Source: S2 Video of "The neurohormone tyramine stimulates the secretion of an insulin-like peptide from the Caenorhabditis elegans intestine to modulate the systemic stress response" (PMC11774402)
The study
The authors ask how tyramine, a neurohormone that C. elegans releases during its flight response, acts on the intestine, and how this relates to insulin-like signalling and resistance to environmental stress.

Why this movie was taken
It belongs to the calcium imaging of the intestine. A freely behaving, wild-type young adult expresses GCaMP6 in the intestine (Pges-1 promoter; brighter when calcium rises). It is on agar containing 30 mM tyramine, after 5 min of acclimation. The caption says food is present; the main text cites this video when describing worms without food, so this is unsure. Single panel: grey is transmitted light, green is presumably the GCaMP signal overlaid. Widefield, 5x objective. The methods give 15 frames per second and recordings of 5 min, but the file has many repeated frames (about 450 distinct of 4950), so its playback timing is unsure. No clock or scale bar; head and tail are not labelled.

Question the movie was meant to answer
How does intestinal calcium behave over time and along the length of the intestine in a wild-type worm exposed to tyramine?

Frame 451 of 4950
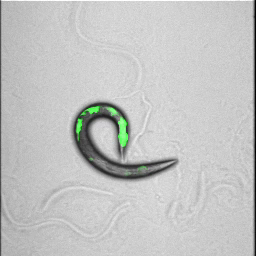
The C. elegans intestine is a tube of 20 large epithelial cells running from the pharynx to the rectum; it digests food, stores fat and secretes insulin-like peptides. In well-fed worms, IP3 receptors release calcium about every 45–50 s, starting in the posterior cells and spreading forward through gap junctions to pace defecation. Earlier work showed that tyramine, released by neurons during flight, acts on the intestine through the G-protein-coupled receptor TYRA-3 and raises insulin-like signalling. Here tyramine comes from the agar, and intestinal GCaMP6 tests whether it changes calcium in time and along the gut.

The worm is curled in a deep bend, its tail probably the thin, whip-like end tucked against the body and its head the opposite end. On that reading, the posterior intestine is already active: GCaMP6 is strongest and nearly continuous just ahead of the tail, patchy around the bend, and weak in a few spots nearer the head. This could be a calcium rise caught at its usual posterior origin or a sustained high posterior level. Uneven reporter expression or tissue thickness could also contribute, and the overlay's sharp edges suggest a display threshold, so unmarked cells are not necessarily calcium-free. One frame cannot separate these.

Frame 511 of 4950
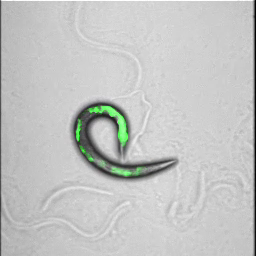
The intestine is now raising calcium well beyond its posterior end, so this is a change in time and not just a fixed pattern of reporter expression. The worm barely shifts its posture, so bending or thickness cannot easily explain the gain. GCaMP6 rises first around the bend, where separate patches begin to merge. It then appears in scattered mid-body spots, and last and most steeply in the anterior intestine just behind its front end. The bulk of the cells next to the tail stay bright, but their rearmost end dims.

Ahead of the bend, this order fits a rise moving headward, probably by IP3-driven release relayed through gap junctions. Behind it, the direction is the opposite: the dim gap near the tail is closed by signal extending from the bend toward the tail. The rise therefore seems to spread both ways from the bend, unlike the usual posterior-to-anterior wave. Patches on the far side of the bend shrink by about a third meanwhile, so cells may cross the display threshold at different times. Whether tyramine triggered this cannot be told from one rise.

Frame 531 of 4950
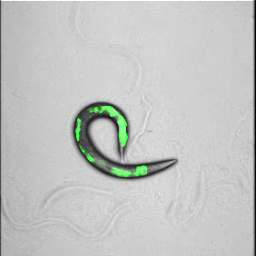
The calcium rise has now reached what is probably the front end of the intestine, where the first ring of cells (int1) would meet the pharynx. A compact, straight-edged block spanning the gut there goes from faint, partial GCaMP6 signal to nearly uniform brightness, its margins first and its middle later. Its sharp borders suggest that a ring of cells responds as a unit, while the slower middle may reflect the lumen or thinner cytoplasm. Focus also sharpens early on, but the block keeps filling afterwards, so focus alone cannot explain the gain.

This late step supports tailward-to-headward spread, probably IP3-driven release relayed through gap junctions. The posterior cells remain bright while the mid-body stays patchy, so no travelling pulse leaves a dark gut behind it; slow reporter decay or a saturated display could hide a posterior fall. No clear body contraction accompanies the rise, so nothing here ties it to a defecation cycle.

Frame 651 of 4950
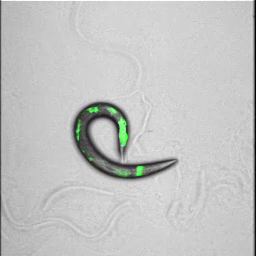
The intestine is now recovering: calcium falls along most of the gut, so the rise was a transient rather than a lasting switch to a high state. The anterior block briefly finishes filling, then narrows from its head-facing side while its rear edge stays put, perhaps a cell boundary. GCaMP6 also fades in the cells behind it and in the mid-body patches. The worm keeps its posture, so bending does not explain the loss. Underneath, IP3-driven release has probably ended and pumps are returning calcium to the ER or out of the cells.

The timing is uneven. Cells on the far side of the bend brighten and peak at about the same time as the anterior block, not before it. The cells at the top of the bend then fire again on their own, roughly doubling their signal while the front is already clearing. This weakens the earlier notes' simple relay and suggests local release with cell-specific timing. The main tail-end group stays brightest, perhaps because the display saturates there, but a gap reopens ahead of it and its rearmost end dims and starts to recover.

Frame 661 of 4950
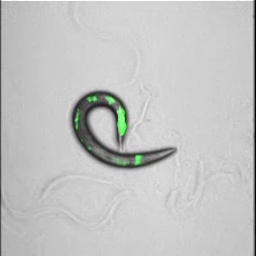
The intestine keeps most of the calcium pattern it had reached in partial recovery, with no clear new wave. GCaMP6 stays strongest in the cells next to the tail, separate patches persist around the bend, and the block near the probable front of the gut remains bright while the cells just behind it are dim. The block and the mid-body spots are weaker than before, which fits continuing calcium clearance, although a softer image exaggerates the loss.

The rearmost end of the tail-end group brightens. Its signal was already climbing before the image softened, so this is probably a small calcium rise there and not only blur.

The worm did not crawl: the tracks in the agar shift with it and its bend is unchanged, so the stage or view moved. The interval is under a second, too short to show whether the posterior cells are holding calcium high or falling slowly.

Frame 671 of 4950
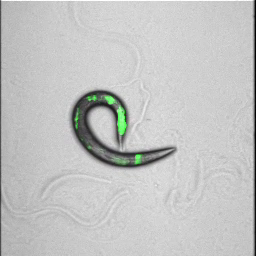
The posterior intestine begins to brighten again while the rest of the gut keeps clearing. GCaMP6 rises by about a third in the cells on the tailward part of the bend, although the dim gap between them and the tail-end group has not yet filled. The far-side patches, the mid-body spots and the anterior block all dim slightly, and the worm holds its bend with no visible contraction. Regions changing in opposite directions cannot be explained by the sharper focus alone.

The rearmost end of the tail-end group stays as bright as in the last image although the picture is now sharp, so its earlier brightening was probably real calcium and not blur. The small dark gaps that reappear in the posterior signal may be gut granules or uneven cytoplasm, but they cannot be identified at 5x.

The interval is under a second, so this is only the start of a change. It does not show whether tyramine is holding calcium high.

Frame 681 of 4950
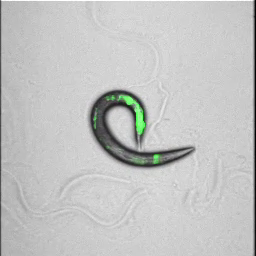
The posterior intestine continues its new calcium rise while the rest of the gut keeps recovering. The cells on the tailward part of the bend brighten further, and only then does the dim gap between them and the tail-end cells fill, until GCaMP6 runs almost unbroken from the tail into the bend. Meanwhile the patches on the far side of the bend lose about half their signal, the mid-body spots fade, and the anterior block dims a little. Because these regions change in opposite directions and the worm keeps its bend, a shift in focus, posture or overall brightness does not easily explain the change.

The order, bend before gap, suggests that signal is moving from the bend toward the tail, probably IP3 or calcium passing through gap junctions, and not out of the tail-end cells; separate release in the gap cells is also possible. During the earlier rise the gap closed as the anterior cells brightened, whereas now it closes while they fall, so posterior and anterior calcium are not locked together. Nothing has yet spread headward.

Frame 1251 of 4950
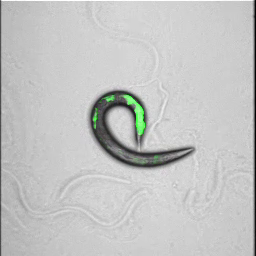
The intestine has fired a second front-to-back calcium transient within a faster posterior rhythm. The bend cycles about three times in this interval, every 160-180 file frames, or about 11 s at the 15 file frames per second implied by a 5-min recording. In each cycle the patch at the top of the bend slides tailward until it fills the gap and joins the tail-end cells, while the far-side cells brighten. The rearmost tail-end cells pulse faster still, about every 6-7 s, so they are not simply held high.

The first cycle stays posterior while the anterior block and mid-body fade almost completely. The next is followed by a mid-body spot and then by the anterior block, which lights from its head-facing rim before the cells just behind it do, and has now nearly faded again. The far-side, mid-body, front order supports a headward relay, probably IP3-driven release through gap junctions, although its last step skips the nearest neighbours.

The anterior peaks lie 450 file frames, about 30 s, apart. The bend holds and no contraction is visible, so a defecation link remains open.

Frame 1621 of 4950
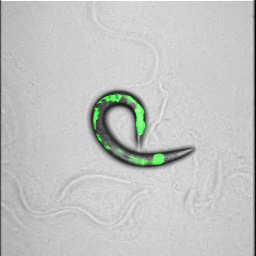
The intestine fires its anterior cells twice more, in two different ways, so its activity is repeated but not stereotyped. The first time, a head-facing spot expands into the whole anterior block while the mid-body and the cells just behind it stay dark. The gap ahead of the tail-end cells is open then; the patch at the top of the bend slides tailward and fills it only as the block reaches its peak. The block narrows from its head-facing side to about a third of its signal. Another bend cycle follows, with spots in the mid-body; the cells just behind the block rise gradually, and it refills completely with the bend and mid-body still active.

The second sequence fits a headward relay through gap junctions. The first does not show one: the mid-body may have carried IP3 or calcium below the display threshold, or the anterior cells, probably int1, may have released their own stores. This tempers the earlier support for a relay. The two firings start only about 235 file frames, or 16 s, apart, so the earlier 30 s is not a fixed period. The worm holds its bend without a visible contraction.

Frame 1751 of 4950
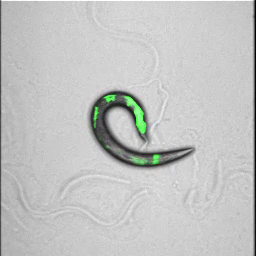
The intestine is clearing calcium at its front while another rise runs through its posterior bend toward the tail. The anterior block again narrows from its head-facing side while its rear edge stays put, so this recovery pattern is repeatable and may reflect a fixed cell boundary or uneven clearance within int1. The cells just behind it lose GCaMP6 signal more slowly, and the mid-body spots almost disappear.

At the bend, the top is bright first; cells nearer the tail then brighten as those further headward fade, and finally the dim gap ahead of the tail-end cells fills. The bend-to-gap passage takes about 130 file frames, or 9 s. This rise thus travels tailward, opposite to the usual defecation wave, probably by IP3-driven release relayed through gap junctions, although local oscillators firing in sequence would look the same.

As the gap fills, the tail swings and kinks while the rest of the body holds its bend. This is the first clear tail movement, and it could be a posterior contraction of the defecation program or an ordinary tail flick; one occurrence cannot tell.

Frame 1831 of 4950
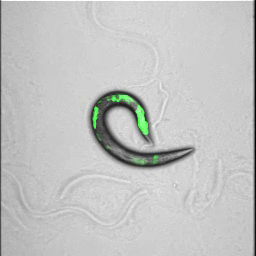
A posterior calcium rise starts at the top of the bend and spreads both ways while the anterior intestine keeps recovering. GCaMP6 first brightens at the top of the bend. The patch then extends toward the posterior group until the two join, while on the other side the far-side cells brighten and thicken and a faint spot appears just beyond them. The headward arm fits IP3-driven release passed through gap junctions, and so does the tailward one. The signal thins at the headward end of the tail-end group, which could be that group's own fall before the tailward arm reaches it; it need not mark a pulse that has left the tail.

The anterior block and the cells behind it keep dimming, so calcium clearance at the front overlaps the new posterior rise, which has not yet crossed the mid-body.

The tail swings outward early and then holds, with its tip still bent. Without a clear squeeze and release, this looks more like a tail flick than a defecation contraction, but does not exclude one.

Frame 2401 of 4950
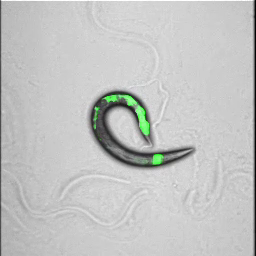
The anterior intestine fires two more calcium transients, with almost complete recovery between them, while the bend cycles about four times. Both times GCaMP6 reappears first in the head-facing part of the anterior block, then fills it. After the first, signal retreats to a rear stripe. The head-facing part therefore starts first and clears first, perhaps because it belongs to different cells from the stripe.

Before the first transient, the cells on the far side of the bend dim, then brighten again as the block fills, with faint mid-body spots. The headward rise in the last note is thus not shown to have reached the front. Before the second, the far-side cells brighten first and fade as the block fills, with the mid-body nearly silent. Hidden relay below the display threshold or local, probably IP3-driven, release both remain possible. Cells just behind the block brighten after its first peak, so some signal may pass tailward there.

The peaks are about 370 file frames, or 25 s, apart, against about 10 s between bend rises, so most posterior cycles do not yield an anterior firing. The main tail-end group stays bright, but its rearmost edge keeps pulsing every 6-7 s. The worm shows no clear contraction.

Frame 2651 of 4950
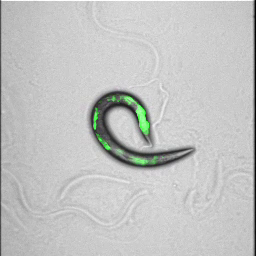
The intestine sends two calcium rises headward, the clearest relay so far, and only the second strongly recruits the cells behind the anterior block. Each time, the top of the bend is bright first, then thins as the far-side cells brighten, and mid-body patches follow about 80 file frames, or 5 s, after the top of the bend. Calcium therefore falls in cells the rise has passed, as in a travelling pulse; IP3-driven release relayed through gap junctions probably explains this. The origin is the bend, not the tail: patches there also extend tailward and close the gap to the tail-end group.

The first rise reaches the mid-body while the anterior block is still clearing from its head-facing side, and it fails to refill the block, perhaps because those cells are refractory or the signal is too weak. The second lights the mid-body and the cells just behind the block, while the block itself is only a faint stripe. It may be about to fire, but has not yet.

The mid-body rises are about 150 file frames, or 10 s, apart, closer than the anterior peaks, so not every wave need reach the front. The main tail-end group stays bright and no contraction is visible.

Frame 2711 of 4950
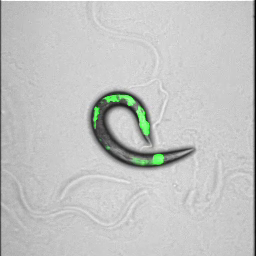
The second headward rise now reaches the front of the intestine, so the block that the last note left as a faint stripe does fire. GCaMP6 appears first as a small spot at its head-facing side, then expands within a few images to fill the gut's width and holds. Meanwhile the mid-body patch shrinks to a speck and the cells just behind the block fade more slowly. This passage from mid-body to front, with clearance behind, supports an IP3-driven relay through gap junctions. The head-facing start does not fit calcium simply flowing in from the neighbours behind; the relay more probably triggers the front cells, perhaps int1, to release their own stores.

A new rise already overlaps this one: cells at the top of the bend brighten and merge, while a gap reopens between them and the tail-end group. The bend may therefore start a rise locally, although the tail-end cells remain bright. Posture holds, with no visible contraction.

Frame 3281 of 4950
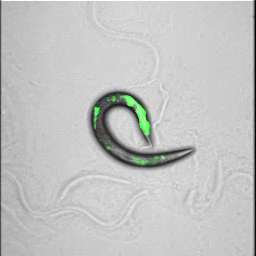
The intestine starts several posterior rises, but its anterior cells fire fully only once more, so posterior activity again outpaces the front. The rise already under way at the bend is followed by brighter mid-body spots and cells behind the anterior block, yet the block keeps narrowing to its rear stripe. This repeats the earlier failed refill and supports a refractory period at the front, perhaps while ER stores refill or IP3 receptors recover; a weak signal could also explain it. The cells behind the block could instead have received a tailward signal from it.

The bend now cycles about every 150 file frames, or 10 s. Each rise appears first between the top of the bend and its far side, then spreads both ways: headward along the far side, and tailward over the top of the bend into the gap. The block refills from a small head-facing spot with little mid-body signal, as the far-side cells peak. It clears to the same stripe while a further rise lights the bend and mid-body. A similar head-facing spot has now appeared, so the front may be about to fire, probably from its own stores. The main tail-end group stays bright while its rearmost edge pulses, and no contraction is visible.

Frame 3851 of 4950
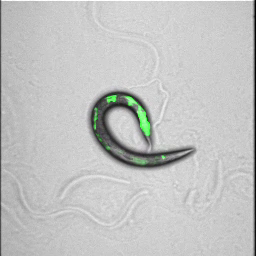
The anterior intestine fires fully once, while the posterior bend keeps a rhythm of about 10 s. Each rise begins between the top of the bend and its far side. One arm runs tailward over the bend, so the gap ahead of the tail-end group is open while the top is bright and fills when the arm arrives. The other runs headward, and mid-body spots brighten about 70 file frames, or 5 s, after each far-side peak. Both fit IP3-driven release relayed through gap junctions.

The previous note expected the front to fire, but its head-facing spot spread only a little, never filled the block, and vanished as the mid-body brightened, so it was an abortive release. At the full firing, the mid-body spots and the block start together and the mid-body peaks first; the mid-body rises again as the block retreats to its stripe. Each headward wave thus reaches the mid-body, but only some are accompanied by anterior firing, perhaps because the front is refractory after most of them.

A head-facing spot has reappeared, but need not lead to firing. The tail tip straightens toward the body without a clear squeeze, so a defecation link remains unproven.

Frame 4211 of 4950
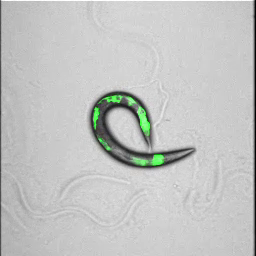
The anterior intestine fires twice, and the first firing shows that this time the head-facing spot led to a fuller response, though its signal peaks at only about three-quarters of the next. Both times the mid-body carries GCaMP6 signal first, then dims as the block fills. This suggests a delayed headward relay, probably IP3 or calcium passing through gap junctions and triggering local release at the front.

Between peaks, the block again clears from its head-facing side to a faint stripe. The mid-body also brightens during that clearance, and again at the second peak together with the cells just behind the block, so the pairing is not one-to-one.

At the bend, the same two-way cycle continues: a rise at the far-side shoulder runs over the top toward the tail and fills the gap, roughly every 160 file frames, or 11 s, against about 260, or 17 s, between anterior firings. Posterior cycling thus still outpaces the front, perhaps because the anterior cells recover more slowly. The worm holds its bend without a visible contraction.

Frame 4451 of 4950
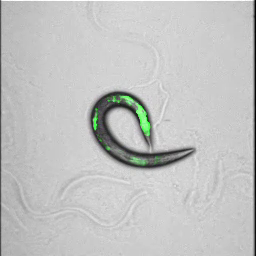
The anterior intestine recovers completely from its last firing, while the posterior intestine completes another full cycle and does not re-excite it. The anterior block again loses GCaMP6 signal from its head-facing side, shrinks to its rear stripe and then nearly disappears, probably as pumps return calcium to the ER or out of the cells. Early on, the cells just behind it brighten and their signal extends tailward before fading, which fits spread from the block or late arrival of the mid-body rise that peaks at the same time.

Posteriorly, the rise at the top of the bend passes tailward and fills the gap ahead of the tail-end group; the gap reopens as the top brightens again, and it fills once more about 170 file frames, or 11 s, later. That is much faster than the fed defecation rhythm, which runs at 50-60 s in other work (PMC4657007). The far-side cells brighten before the top of the bend, and the gap fills last, so this cycle runs headward-to-tailward behind its origin and is not a tail-to-head relay.

The mid-body rises too, soon after the far side, yet only a slight brightening behind the block follows. The front may still be refractory, or the signal too weak. No contraction is visible.

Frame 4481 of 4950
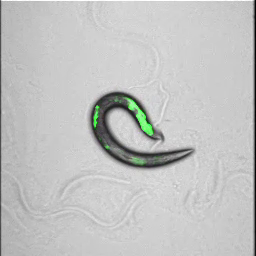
The worm's tail muscles act while calcium in the posterior intestine is high: the tail swings away from the body within one or two new images, and its tip hooks as the rest of the body holds its bend. As in the earlier tail swing, the movement follows filling of the gap ahead of the tail. In defecating worms, posterior intestinal calcium drives proton release that contracts the overlying muscle, so a link is possible. However, many earlier fillings had no such movement, and the GCaMP6-bright posterior gut shifts with the tail without clearly shortening. A neuron-driven, one-sided tail bend is at least as likely.

The far-side cells brighten and their patch thickens where the body is still, so that rise is probably real calcium release. The weaker spots at the top of the bend fade meanwhile, though the moving tail may have rotated that region. The rear stripe of the anterior block nearly vanishes, while the cells behind it stay faintly lit, so the front is still clearing and has not fired.

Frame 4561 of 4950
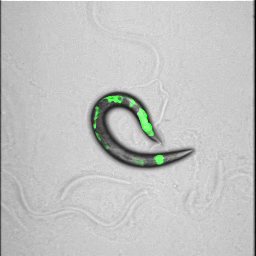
The front of the intestine fires again, about 410 file frames, or 28 s, after it last began to fire and within the earlier irregular range. The anterior cells, probably int1, are quiet at first; then GCaMP6 appears as a small head-facing spot and fills the gut's width over a few images. The cells just behind stay faint, so no visible wave enters from them. Recovered stores and local IP3-driven release are a likely cause, though a delayed effect of the earlier mid-body rise remains possible.

The far-side cells peak first, and the top of the bend lights up afterwards, at about the same time as the front, too nearly together for that rise to have travelled to the front. As the top brightens, the gap ahead of the tail-end cells reopens, as in earlier cycles whose tailward arm had yet to arrive. The far-side patch thins while faint spots appear further headward, a modest sign of relay.

The hooked tail tip straightens without a visible squeeze, which favours a neuron-driven flick over a defecation contraction.

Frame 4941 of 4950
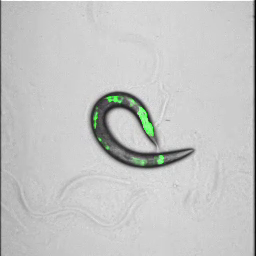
The intestine ends the movie still cycling: the posterior completes two cycles while the front, probably int1, fully fires once and starts again. The top of the bend brightens about every 180-190 file frames, or 12 s, and each time its signal passes tailward and fills the gap ahead of the tail-end cells about 5 s later. The far-side cells cycle a little faster, and the rearmost tail-end cells faster still. The anterior block fills, clears from its head-facing side and nearly disappears, then lights again from a head-facing spot about 380 frames, or 25 s, after the last such firing began.

The front therefore skips the intermediate posterior peak, while only its faint stripe remains. Together with the different rates along the gut, this strengthens the idea of weakly coupled oscillators, with slow ER refilling or IP3-receptor recovery at the front probably limiting it to alternate cycles here; the earlier intervals were less regular.

The cells just behind the block brighten during its clearance, so spread may run tailward there. Both gap fillings pass without a new tail swing, weakening the defecation link. Calcium stays oscillatory under tyramine, but tyramine's own contribution needs an untreated comparison.

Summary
The C. elegans intestine is a tube of coupled epithelial cells in which IP3 receptors, known from other work, release stored calcium and gap junctions can pass the signal on. Under tyramine, this intestine never settled. The title card gives 10x playback and the 4,500 image frames fit a 5-min recording, so 15 file frames are about 1 s. The first rise spread from the bend to the probable front within about 6 s (frames 451–541) and was declining by 651. The front, probably int1, filled 12 times at irregular intervals of about 235–485 frames (16–32 s, median 25 s), usually clearing to a faint stripe. The bend cycled every 10–11 s, and the rearmost tail-end cells every 6–7 s, though most of the tail-end group stayed bright, perhaps from display saturation. Bend rises began at the top of the bend or its far-side shoulder, not at the tail, and spread both ways: tailward to fill the gap ahead of the tail-end cells, and headward to the mid-body. Some headward rises were followed by anterior firing (2401–2711), others were not, and some firings had no visible relay. The worm held its bend, with tail swings near 1747 and 4474 but no clear defecation contraction.

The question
Intestinal calcium oscillates at different rates along the gut: fastest at the tail end, intermediate at the bend, slowest and nearly all-or-little at the front, with a weak mid-body between. Frames 451 and 532 show the front faint, then lit; 3502–3628 show a bend rise running tailward; 2404–2647 show headward relays; 3281–3331 show a head-facing spot that fails. A single untreated companion worm (S1) crawls and shows five gut-wide waves about 58 s apart, so this worm's front fires about twice as often, in smaller, less coordinated events. One tyra-3 worm on tyramine (S4) still shows large rises about every 35 s, and one itr-1 worm (S5) only two in 5 min. These fit tyramine driving frequent IP3-receptor-dependent release, but one worm per condition cannot measure TYRA-3's share. A thresholded overlay hides amplitudes, and head and tail were inferred, though the companion worms support the reading.

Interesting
1. Waves start at the bend and run in both directions, unlike the usual posterior-to-anterior wave, and neighbouring regions keep different periods (about 6.6, 11 and 25 s). Tyramine may excite every cell, so that weakly coupled oscillators replace one posterior pacemaker. Sure of the periods, moderately sure of the directions, less of the cause. Test with unthresholded imaging in straight worms, and in gap-junction (inx-16) mutants.

2. Anterior firing often begins and clears at the block's head-facing side, and one spot clearly failed (3281–3331). That side may be a local initiation site, and slow ER refilling or IP3-receptor recovery may make the front skip most posterior cycles. Uneven reporter levels or cell thickness could mimic it. The pattern is repeated, but its cellular basis is a guess. Test at high magnification with cell boundaries marked and int1 ablated.

3. The worm barely moves while its intestine oscillates, so gut cycling does not require locomotion. Exogenous tyramine immobilises wild-type worms, partly through LGC-55 and SER-2 (PMC4562599), so this is probably a drug effect. The tyra-3 and itr-1 companion worms also stay nearly still, so stillness seems to need neither TYRA-3 nor strong intestinal oscillation. Test in lgc-55 and ser-2 mutants, tracking defecation contractions alongside calcium.

